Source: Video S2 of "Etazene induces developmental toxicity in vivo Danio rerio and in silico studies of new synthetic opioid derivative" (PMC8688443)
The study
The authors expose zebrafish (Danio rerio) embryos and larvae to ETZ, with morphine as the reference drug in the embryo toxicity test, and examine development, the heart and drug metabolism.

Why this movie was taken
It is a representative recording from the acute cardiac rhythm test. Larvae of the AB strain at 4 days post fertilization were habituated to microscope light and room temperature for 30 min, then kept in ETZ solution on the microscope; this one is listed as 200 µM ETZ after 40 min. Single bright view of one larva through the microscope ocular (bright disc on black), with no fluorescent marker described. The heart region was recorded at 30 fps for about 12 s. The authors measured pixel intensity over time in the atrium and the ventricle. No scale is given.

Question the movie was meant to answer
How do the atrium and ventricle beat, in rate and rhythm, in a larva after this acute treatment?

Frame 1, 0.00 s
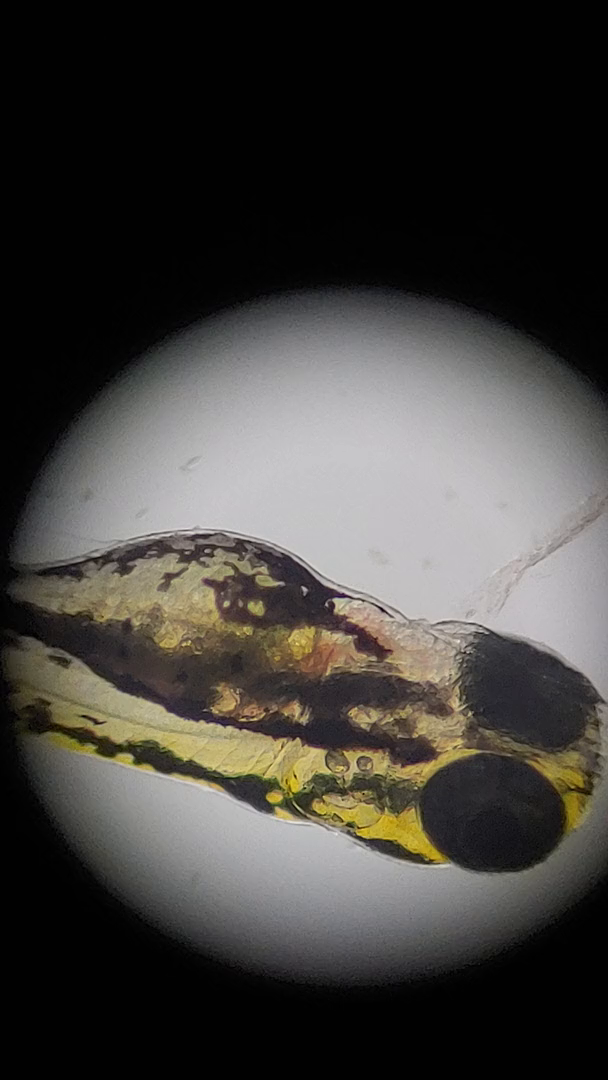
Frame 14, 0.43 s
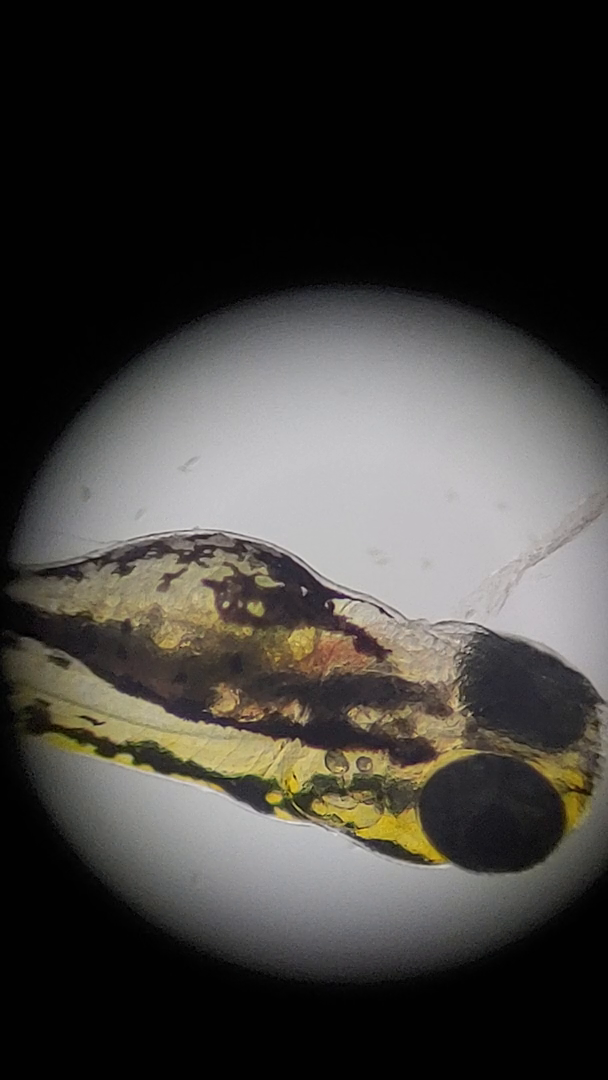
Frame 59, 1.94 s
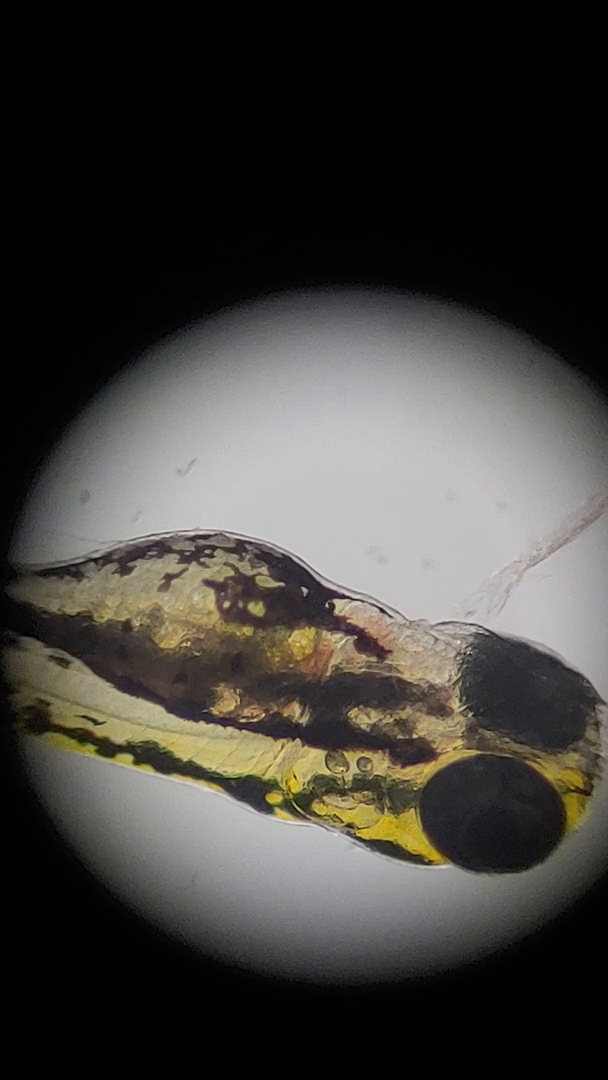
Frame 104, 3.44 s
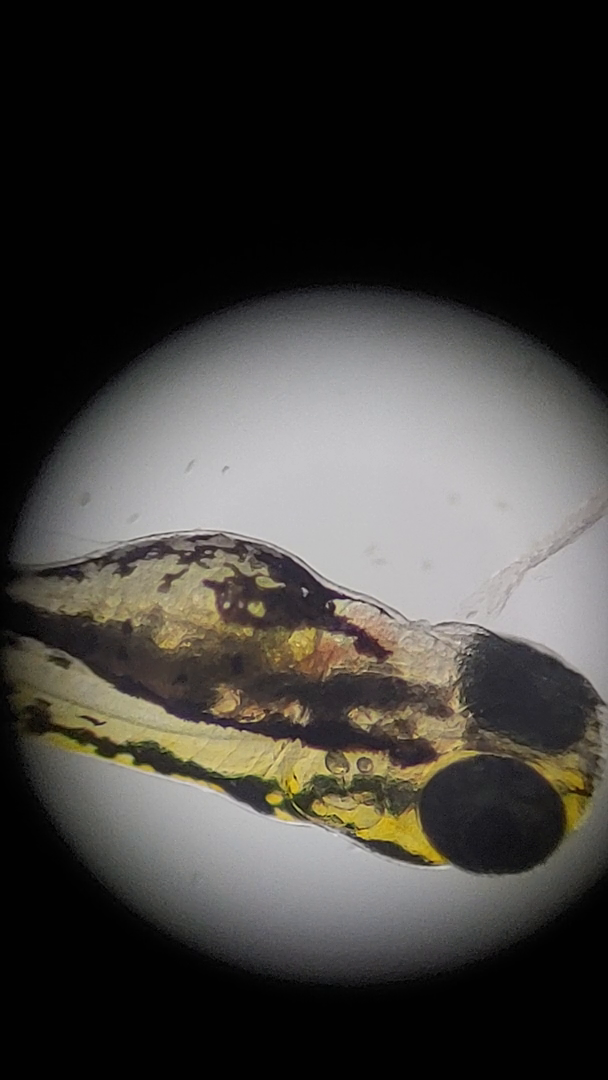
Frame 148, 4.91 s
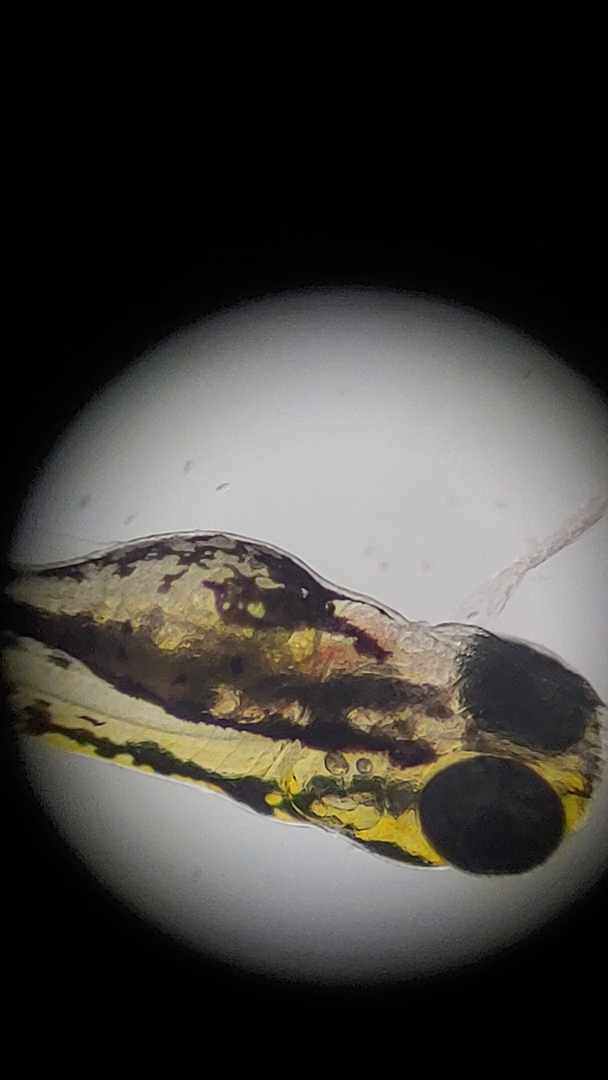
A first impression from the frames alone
Fixed two-to-one atrioventricular coupling with a slow, steady atrium. Seen in frames: each chamber's blood tint shows the atrium contracting about every 0.68 s (near 88 per minute), and the ventricle ejecting only after every second atrial beat (near 44 per minute). There is no one-to-one run, three-to-one run or pause. Established: hERG-type block in zebrafish causes slowing with two-to-one block. Inference: ventricular or canal recovery takes longer than one atrial interval and less than two. The clean lock at an already slow atrial rate suggests a large prolongation of recovery. The background asks about rhythm but does not state this result, and one larva cannot assign it to the drug.

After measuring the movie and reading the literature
Drug-treated fish heart skips every second ventricular beat
In one zebrafish larva recorded as treated with the opioid etazene, the ventricle pumps only once for every two atrial beats throughout the 12 s film, and the source paper already reports and plots this.

The first reader is right about the rhythm. In this one treated larva the chamber beside the yolk beats at twice the frequency of the chamber beneath the ventral wall for the whole film. The atrium beats 17 times at a mean interval of 0.682 s and the ventricle ejects 9 times at 1.362 s; all 8 measurable conducted beats are followed by an ejection at a nearly constant delay. After each of 8 blocked atrial beats the ventricle fills with blood without a comparable ejection. Four of five ventricular boxes show this clearly; the fifth, at the chamber's edge, does not separate the two kinds of beat. The one control larva beats 1:1 at about 130 per minute.

None of this is new. The paper states that 2:1 atrioventricular block occurred at 200 and 300 µM, compares it with zERG inhibitors and calcium-channel activators, and plots the rhythm. The atrial peaks in Fig 6d fall at the times I measured, so that panel almost certainly comes from this movie. Fig S1, the time course, could not be opened. Bradycardia with 2:1 block is a familiar response of zebrafish larvae to hERG-blocking drugs.

Cause and mechanism are not tested by this film. The drug as cause rests on the paper's group data. Prolonged ventricular recovery is the leading inference: the ventricle stays pale 0.45-0.52 s, against 0.29-0.34 s in the control, in every box tried. Against a simple version of it, the ventricle half-refills within 20 ms of the blocked atrial beat, before that impulse should arrive, whereas in larvae given terfenadine it was reported to stay contracted. Failing conduction through the canal remains possible. I had thought the atrium-to-ventricle delay was longer than in the control, but this depends on the boxes chosen and is withdrawn.

'Steady atrium' may need a small correction. Atrial intervals containing an ejection average 0.669 s and those without 0.695 s, 8 of each. The sign held in 36 of 36 threshold settings but in 7 of 8 threshold-free tests, one showing no difference. Motion of the neighbouring ventricle may produce it. It resembles ventriculophasic sinus arrhythmia, known in human heart block (established knowledge); two searches showed no zebrafish report. It is a lead, not a result.

Verdict: a real, clean observation in one larva, already reported and plotted by the authors.

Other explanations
(1) Slowed or failing conduction in the atrioventricular canal, sodium- or calcium-channel type (about 30%, may combine with the first): for it, refilling during the blocked beat. A longer delay was not robust: 0.142-0.245 s against 0.119-0.186 s in control across box choices, ranges overlapping. (2) Opioid-receptor, vagal or other effect (about 15%): slowing fits; untested. (3) Light, temperature or handling without drug: unlikely; control is 1:1 and the paper has group data. (4) Ventricular beats of alternating strength mistaken for 2:1: unlikely; no comparable brightening after blocked beats in four of five boxes, though a very weak twitch remains possible. (5) Drift, repeated frames or sampling: excluded; about 20 frames per atrial beat and different frequencies in the same frames.

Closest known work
PMC8688443 (opened: passages, Figs 3 and 6): same recording, same result; nothing of the main finding is left as new. PMC8533351 (opened, passages): terfenadine gives bradycardia and 2:1 block in larvae; other drug, and its ventricle stayed contracted in the missed beat, while here it refills. PMC10531093 (opened, passages): cathinones and cocaine give atrioventricular block, and it states that hERG block in zebrafish shows as bradycardia or 2:1 block. PMC6243390 (opened, passages): terfenadine, slowed heart and atrioventricular block. PMC11649529 (opened, passages; hERG prediction from its abstract): nitazenes predicted to block hERG; cites the source paper for heart block. Possibly new, and tentative: a small atrial interval alternation; two searches showed no zebrafish report in the openings returned, open papers only.

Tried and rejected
Longer atrium-to-ventricle delay: first boxes gave 0.231 against 0.149 s, but with nine box pairs per movie the ranges overlap, so it is withdrawn as evidence. Hidden ventricular contraction after blocked beats: none of comparable size in four of five boxes; the fifth is uninformative. Drift and repeated frames: excluded. Odd/even alternation in the control: none, 0.463 against 0.461 s. A low-threshold peak finder marked 8 extra ventricular maxima of 1.5-2.7 grey levels; these precede the conducted atrial beat, at the end of the filling plateau, and were not counted. Interval alternation: one peak-time test of 8 shows none and two of 8 overlap. Fig S1 could not be opened.

